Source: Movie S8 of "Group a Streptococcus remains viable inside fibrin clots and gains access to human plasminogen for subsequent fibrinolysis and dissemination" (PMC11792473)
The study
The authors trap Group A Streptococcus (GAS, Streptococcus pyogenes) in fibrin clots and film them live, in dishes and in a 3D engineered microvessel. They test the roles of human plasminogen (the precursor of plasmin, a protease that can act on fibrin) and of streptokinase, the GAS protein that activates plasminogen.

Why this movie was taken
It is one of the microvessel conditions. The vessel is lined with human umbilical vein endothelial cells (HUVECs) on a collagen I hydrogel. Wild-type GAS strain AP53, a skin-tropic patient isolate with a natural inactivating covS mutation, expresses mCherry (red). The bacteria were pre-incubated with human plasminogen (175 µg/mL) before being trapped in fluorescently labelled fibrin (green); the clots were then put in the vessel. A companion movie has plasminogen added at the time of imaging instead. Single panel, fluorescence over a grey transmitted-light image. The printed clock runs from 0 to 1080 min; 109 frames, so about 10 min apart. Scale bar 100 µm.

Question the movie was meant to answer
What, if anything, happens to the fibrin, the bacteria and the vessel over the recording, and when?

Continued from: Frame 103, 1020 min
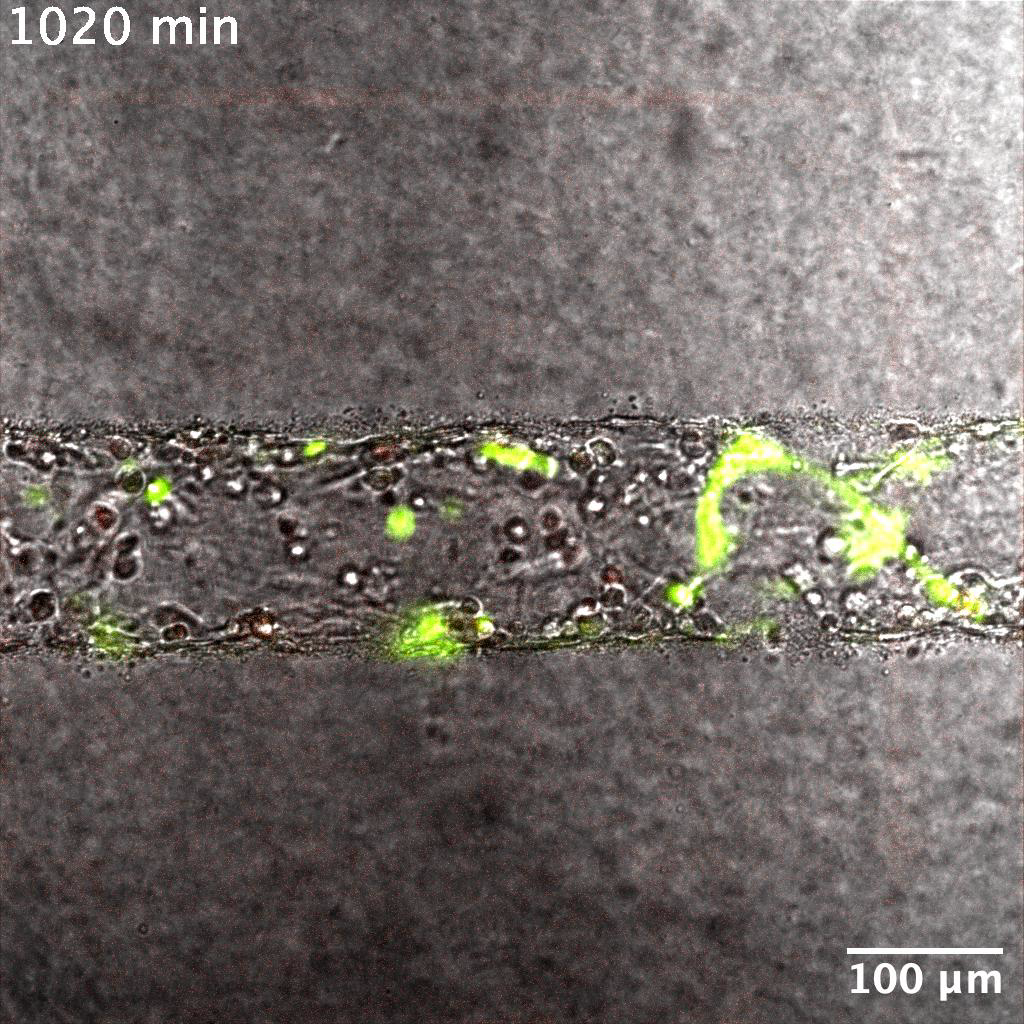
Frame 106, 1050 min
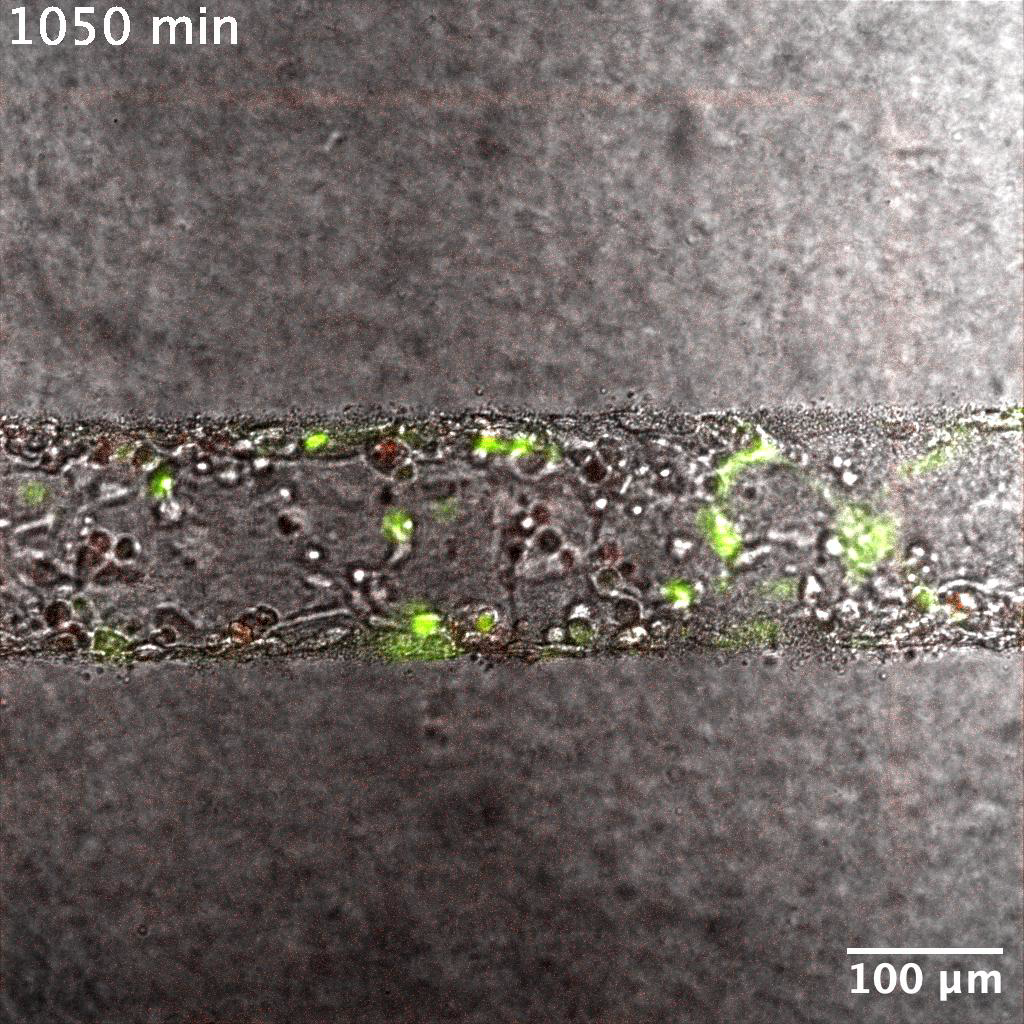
The fibrin is now dissolving throughout the vessel, the strongest sign of lysis so far. The area of bright fibrin is only about a third of its 980 min value. The arm of the large clot parts from its small anchoring bead by 1030 min, the bead chain toward the bacterial focus breaks up by 1040 min, and the strand across the arch nearly disappears by 1050 min. The lobe on that side stays in place but turns dim and mottled, as expected if its mesh is being hollowed out rather than simply recoiling. The wall clot also fades around a bright core. Plasmin is the likeliest agent, from bacterial streptokinase or endothelial activators. Focus is an unlikely main cause, because cells beside the fading fibrin keep visible outlines.

The fine-grained layer thickens over both walls, obscuring the endothelial line beside the large clot, and reaches outside its former position. Outgrowing bacteria fit this spread and its timing with the fibrin loss better than cell debris, although the grains remain almost unlabelled. If so, the bacteria are escaping along the vessel margin rather than from the separate mCherry focus.

That focus is brighter than at 1030 min but no larger, and some rounded cells show mCherry-channel signal, perhaps from bacterial uptake, cell autofluorescence or unmasking by fibrin loss.

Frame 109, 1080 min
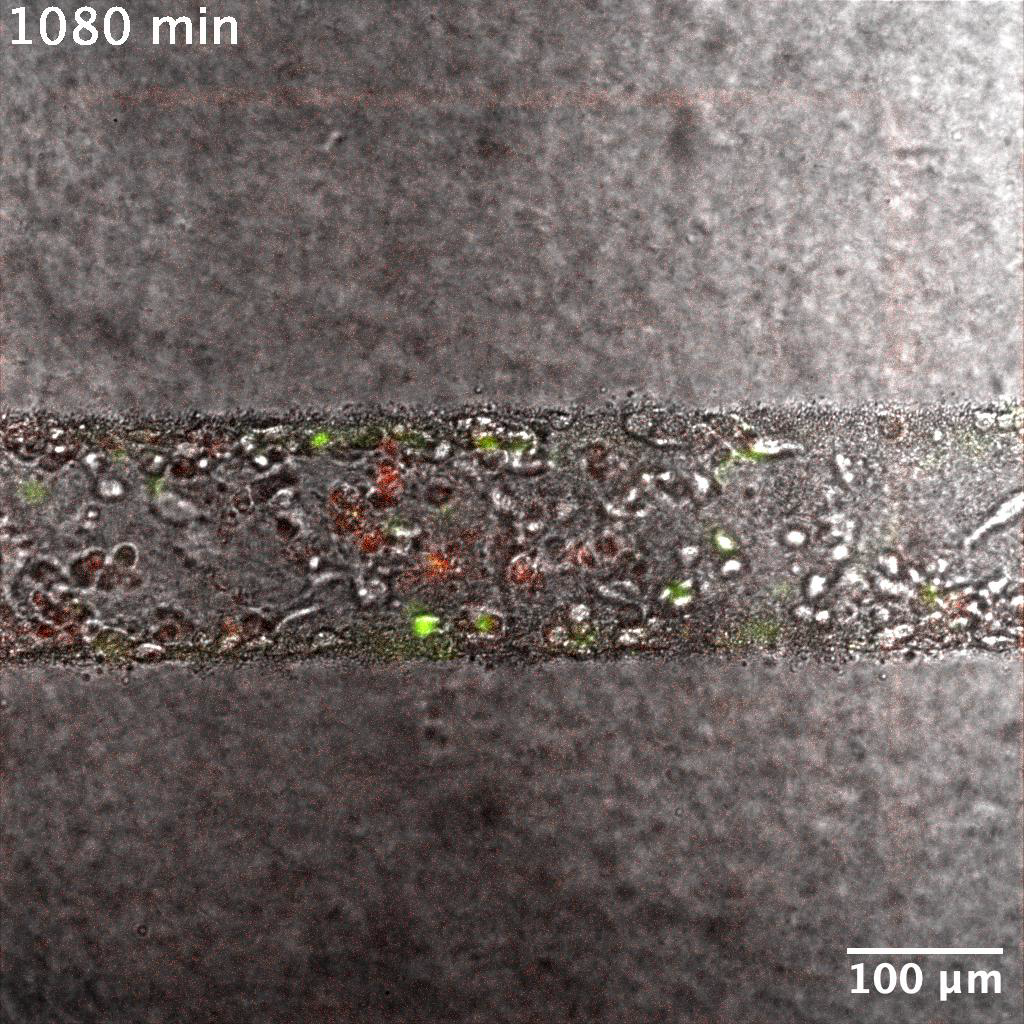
The clot has nearly dissolved, and bacteria are probably multiplying and spreading through the lumen and along its walls. The dim lobe near the bacterial focus is mottled at 1060 min and almost gone by 1080 min, while the opposite arm breaks from the wall-attached strand and shrinks to a bead. Bright fibrin now covers about 5% of its 980 min area. Unlike earlier compaction, signal disappears without gathering elsewhere. Lumen cells stay recognisable and one wall bead stays bright, so defocus alone is unlikely. Plasmin is the likeliest cause: cut fibrin exposes C-terminal lysines that bind more plasminogen, so lysis can accelerate (PMC3891004), and bacterial growth would add streptokinase.

Fine grains now line both walls and extend into the lumen, densest where the large clot stood. A diffuse mCherry patch appears mid-lumen at 1070 min, amid new graininess, and is brighter by 1080 min, joined by clusters among nearby rounded cells. Released, growing bacteria fit better than autofluorescence. These patches lie away from the vanished lobe, so their source is unclear, and most of the grains remain weakly labelled.

Rounded endothelial cells crowd the lumen, probably injured or detached, and the crisp endothelial lines have largely given way to the granular bands. The bands reach roughly 15 µm beyond where those lines ran, so bacteria or debris may have spread under the lining or into the gel surface, though the collagen farther out looks uninvaded.

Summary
AP53 binds human plasminogen through PAM, and its streptokinase drives conversion to plasmin (PMC8230121), which can cut the fibrin that traps the bacteria. Here the fibrin was mostly rearranged for about 16 hours before it was lost. From 0 to 120 min small pieces shortened and rounded and the bright fibrin area fell by roughly a quarter, partly through compaction and a focus change. From 130 to about 980 min total fibrin signal did not fall, while the large clot was compacted, rejoined and strung into an arch. Endothelial traction probably drove this. Rounded endothelial cells accumulated from about 230 min and were abundant by 920 min. Fine grains appeared outside the endothelial line over the large clot's outer corner at about 970-990 min. The taut cord from that corner failed at 1000-1010 min and the grains spread into the space left. Bright fibrin fell to about a third of its 980 min area by 1050 min and 5% by 1080 min. mCherry patches appeared mid-lumen at 1070-1080 min. Bacterial outgrowth with late plasmin activity is the likeliest explanation. The crisp endothelial line was replaced by granular bands, so an intact lining is doubtful.

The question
The movie answers partly. Fibrin persists for about 16 hours and is then lost in roughly 100 min, between about 980 and 1080 min. Bacteria are inconspicuous until grains appear at about 970-990 min and mCherry patches at 1070-1080 min, which makes late outgrowth and dispersal probable. The endothelium becomes rounded and ends severely disrupted, and the granular bands reach slightly past its former line; deeper collagen looks uninvaded. Overlap of mCherry-channel signal with fibrin does not locate trapped bacteria, because it follows fibrin brightness in fixed proportion. This movie alone cannot show that plasmin or streptokinase caused the loss, or that pre-incubation changed its timing. Two companion vessels help a little. With plasminogen added at imaging, fibrin also held until about 900 min, lost over 80% of its area by 960 min, and the lumen then filled with similar grains. In the vessel whose title lists no plasminogen, fibrin fell earlier, by about three quarters between 240 and 390 min, with far more mCherry from the start. Bacterial load therefore differs between vessels, and timing cannot be assigned to plasminogen. The dish movies' titles report no dissolution by the streptokinase mutant, which supports streptokinase as the cause in that setting.

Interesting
First, the fibrin was pulled, split and rejoined for hours with no fall in signal, then began to fail at a strained corner. In single-fibre experiments, plasmin cutting appears to depend on fibre strain (PMC4340865), so endothelial pulling may help decide where lysis starts. I am fairly confident of the remodelling, less of this link. Bacteria-free clots, with and without a myosin inhibitor, would test it.

Second, a fine-grained layer starts beside the corner that fails first, then spreads over both walls and into the lumen as fibrin disappears. The grains, roughly 1-2 µm, are probably dense bacteria with little mCherry, perhaps because the chromophore needs oxygen to mature (PMC10386293); cell debris is the alternative. The apparent late widening of the vessel is mainly this layer extending past the old endothelial line, rather than clear relaxation of the wall. A DNA or GAS-specific stain, a viability dye and z-stacks would help.

Third, some rounded cells far from the large clot carry mCherry-channel signal from about 210-230 min. This could mean early bacterial uptake or autofluorescence, and the background in that channel rises slowly over the movie; my confidence is low. Unlabelled GAS, confocal sections and antibiotic protection would distinguish them.

